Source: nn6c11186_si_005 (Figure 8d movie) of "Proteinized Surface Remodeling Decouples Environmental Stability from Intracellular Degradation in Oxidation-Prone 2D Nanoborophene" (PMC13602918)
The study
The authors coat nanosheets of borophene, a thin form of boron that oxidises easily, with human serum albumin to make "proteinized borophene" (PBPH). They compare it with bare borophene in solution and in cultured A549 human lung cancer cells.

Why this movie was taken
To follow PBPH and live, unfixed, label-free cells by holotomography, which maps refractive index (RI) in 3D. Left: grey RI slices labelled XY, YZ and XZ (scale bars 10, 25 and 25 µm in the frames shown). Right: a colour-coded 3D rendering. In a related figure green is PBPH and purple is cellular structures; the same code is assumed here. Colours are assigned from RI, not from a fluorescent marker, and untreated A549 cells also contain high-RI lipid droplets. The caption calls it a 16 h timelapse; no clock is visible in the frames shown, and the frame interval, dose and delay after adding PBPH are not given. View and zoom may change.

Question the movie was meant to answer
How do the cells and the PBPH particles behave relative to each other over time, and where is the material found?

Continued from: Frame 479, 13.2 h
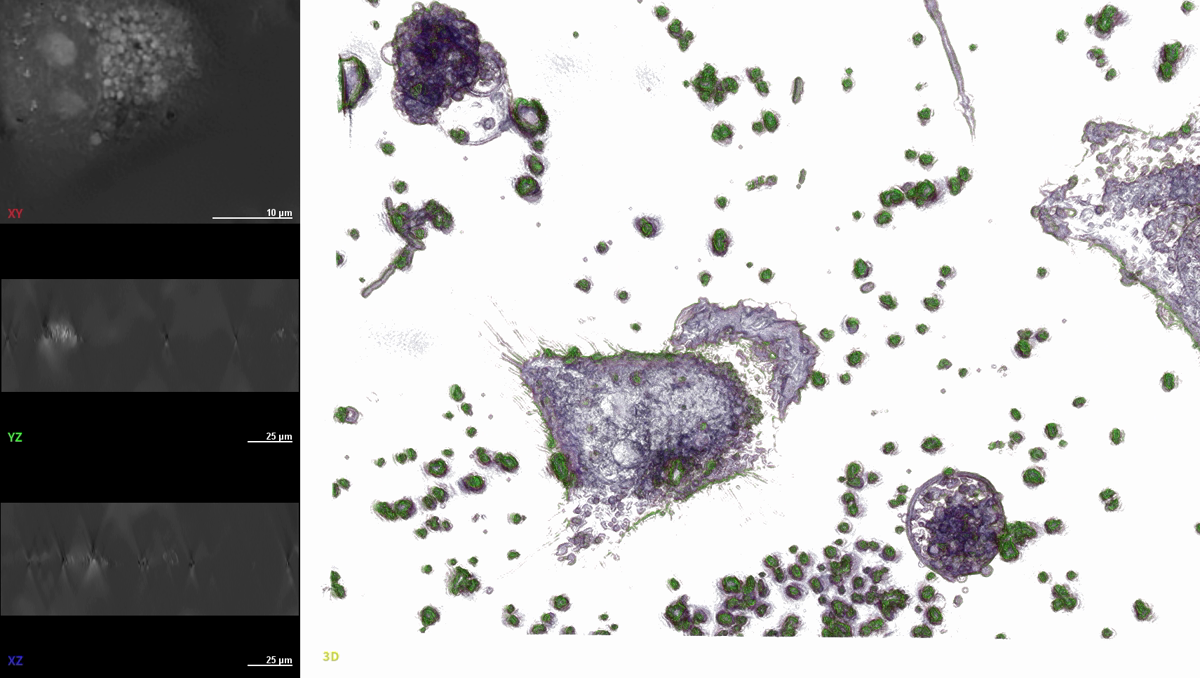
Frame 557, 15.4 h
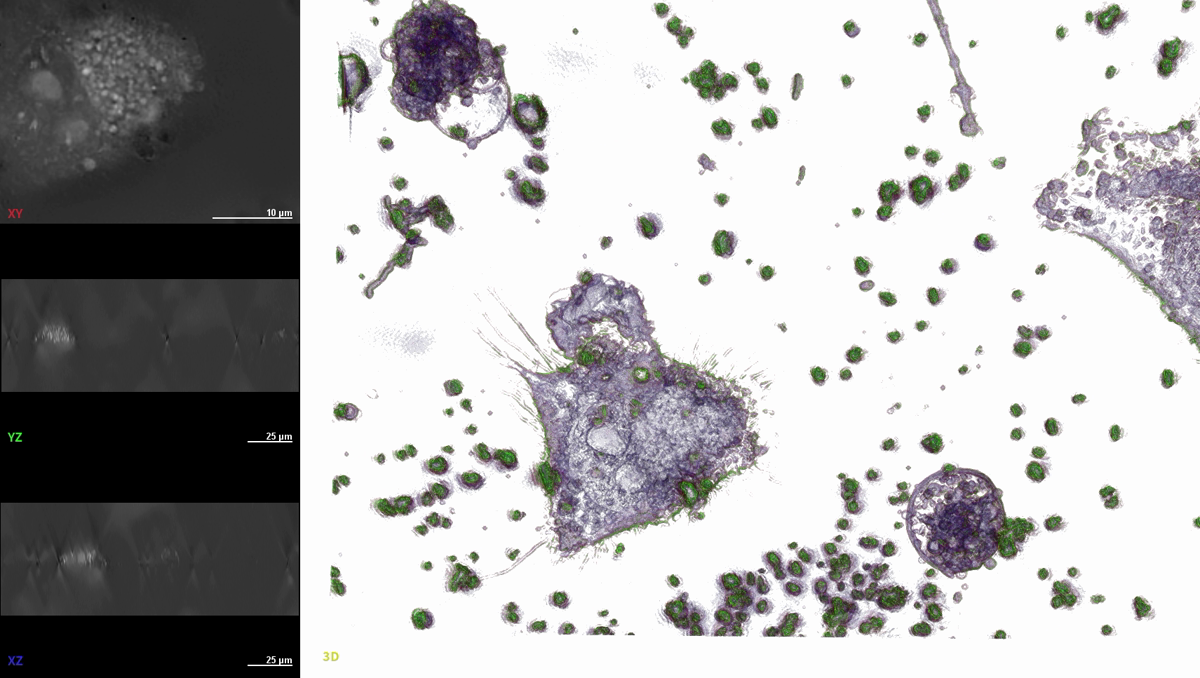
The central cell shifts its protrusion along its upper margin toward the formerly tapered end. The crescent loses its arm around the blunt end, slides along the edge, collapses into small knobs, then regrows as an arched, ruffled sheet. This continuity fits a lateral wave of actin assembly better than the independent lamellipodia I favoured. The blunt side is no longer the front: its granule-filled lamella withdraws, leaving a fringe of probable retraction fibres. The lower-left granules are drawn into a compact corner, making the cell triangular.

A hollow ring appears beside the shrinking ruffle and reaches the margin, where its lumen becomes PBPH-coded. Companion slices of this cell show a thin-walled ring outside the margin replaced, within one 2 min step, by a smooth round cavity about 2.3 µm wide inside the cell, darker than the medium. It is probably a macropinosome, since ruffles can close over gulps of medium (PMC10212538); a collapsing bleb beside a new vacuole is the alternative. A fluid-filled, low-RI cavity thus receives PBPH code, so the code cannot identify PBPH. The older ring-shaped clump keeps station near the nucleolus as the lower edge closes around it. Most free clumps remain fixed; uptake of PBPH is unproven.

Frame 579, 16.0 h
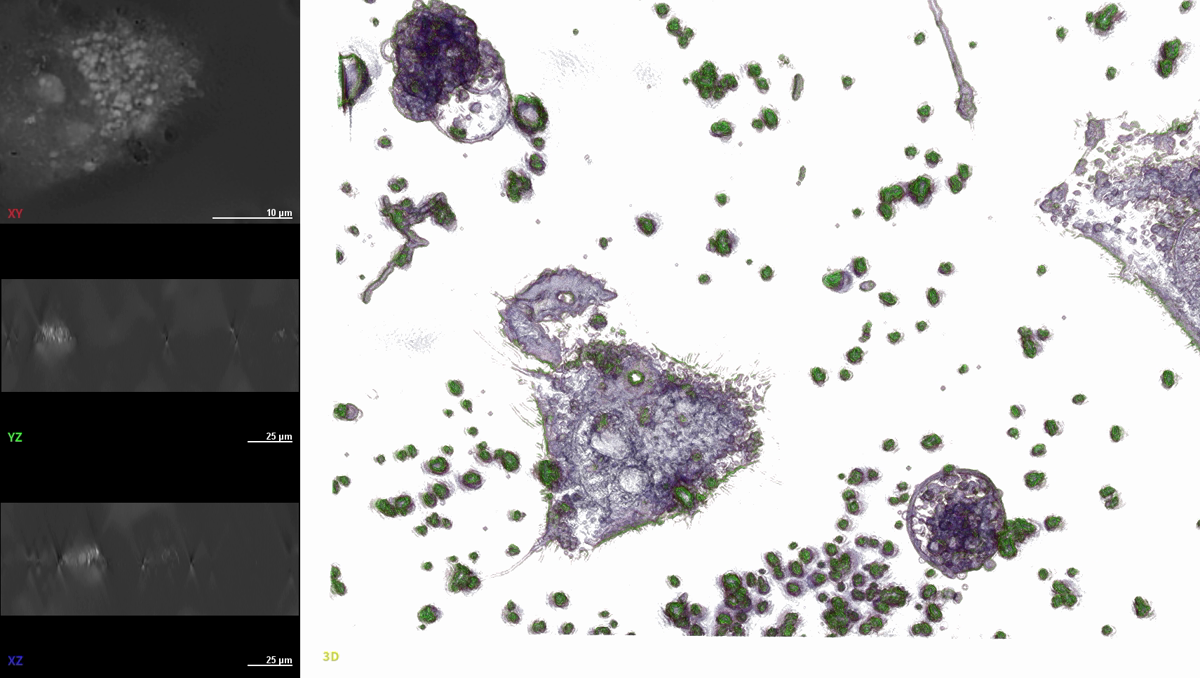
The central cell continues to drive its ruffle along its edge, carrying protrusion to the upper corner where the retraction fibres lie. The arch first loses its connection on the granular side, then swings over and ends as a hooked sheet held mainly at that corner, all within about 6 min of matched clock time. This supports a lateral wave of actin assembly. The vacated margin is left as loose granules and short fibres, as expected when a thin lamella withdraws.

Hollow rings arise inside the sheet, and one gains a partly PBPH-coded rim. Companion slices show smooth, round, dark cavities in the sheet, as fluid-filled macropinosomes would look; folds remain possible, but nothing marks them as captured particles. The earlier cavity stays at the upper margin, and the ring-shaped clump stays at the lower one.

Most free clumps stay fixed, but a few appear or vanish between cells, probably loose particles drifting. The rounded bodies still do not migrate. By the end, most PBPH remains extracellular, some moves with the cell, and uptake is unproven.

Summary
A549 cells crawl by building actin-driven sheets at the edge and pulling in adhesions elsewhere. From 0.0 to about 3.9 h one recorded volume is rotated, and 8.8–8.9 h includes a pure magnification. A companion recording of the same field carries a clock; matching its shapes shows that the live sequence, label 3.9–16.0 h, covers only about 9:58 to 12:00 h of that run, one step every 2 min. The label times are therefore not elapsed time.

The central cell repeatedly relocates its protrusion. Its lamellipodium swings from beneath it to the blunt end (5.6 h), rounds that end to the upper margin (7.8 h) and folds up (8.8 h). A lower crescent forms by 11.0 h, then gives way to an upper one by 13.2 h as the pointed end retracts, leaving probable retraction fibres. By 16.0 h the ruffle reaches the upper corner and the cell is roughly triangular. The second cell partly retracts and remodels its edge. The two rounded, probably dying or dead cells do not migrate. Most free PBPH clumps stay fixed between cells.

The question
Partly answered. Most material classified as PBPH stays outside cells and nearly stationary while the central cell remodels around it (compare 0.0, 8.8 and 16.0 h); there is no clear gathering of clumps. A few clumps associate with the cell. The ring-shaped clump moves several µm with it, against about 0.3 µm for the best-fixed free clumps, and focuses nearer the nucleoli than the substrate, supporting attachment to the upper surface or uptake. Its approach to a nucleolus by 11.0 h, from about 12 to 8.5 µm, is half due to the nucleus moving; they then travel together.

Entry is not shown. Rotation (1.3, 3.0 h) places cells and clumps near one layer, but depth blur hides whether material lies on, under or inside a cell. PBPH-coded pixels mostly read as dark as, or darker than, the medium in the slices, and fluid-filled cavities and cell edges also receive the code, so it is not specific. Without untreated cells, no effect of PBPH on behaviour can be inferred.

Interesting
1. The ruffle slides around the cell edge, roughly 25 µm in 16 min, and regrows elsewhere (5.6–16.0 h). This could be a lateral wave of actin assembly steering a cell that lacks a stable front; peripheral ruffles travel around other cells too (PMC6705860). I am moderately confident, since two sheets coexisted briefly around 12.3 h. Image LifeAct and a Rac activity sensor, with and without Rac or Arp2/3 inhibition, including untreated cells.

2. Hollow rings arise in or beside the ruffle, and one becomes PBPH-coded as it reaches the margin (14.6–15.4 h). In companion slices it is replaced within 2 min by a dark, 2.3 µm cavity inside the cell. This is probably a macropinosome taking in medium (PMC10212538), a possible PBPH route; confidence is moderate for fluid uptake and low for PBPH as cargo. Add fluorescent dextran and labelled PBPH, inhibit macropinocytosis with EIPA, and check by correlative electron microscopy.

3. The two rounded bodies keep their form through the live sequence, one with a persistent clear bleb containing PBPH-coded spots. They may be dying or dead cells that expose, trap or mimic PBPH; their death is probable, its cause unknown. The apparent PBPH core of one (2.6–2.8 h) was a neighbouring clump seen in projection. Use annexin V and a membrane-impermeant dye, boron mapping, and untreated controls.

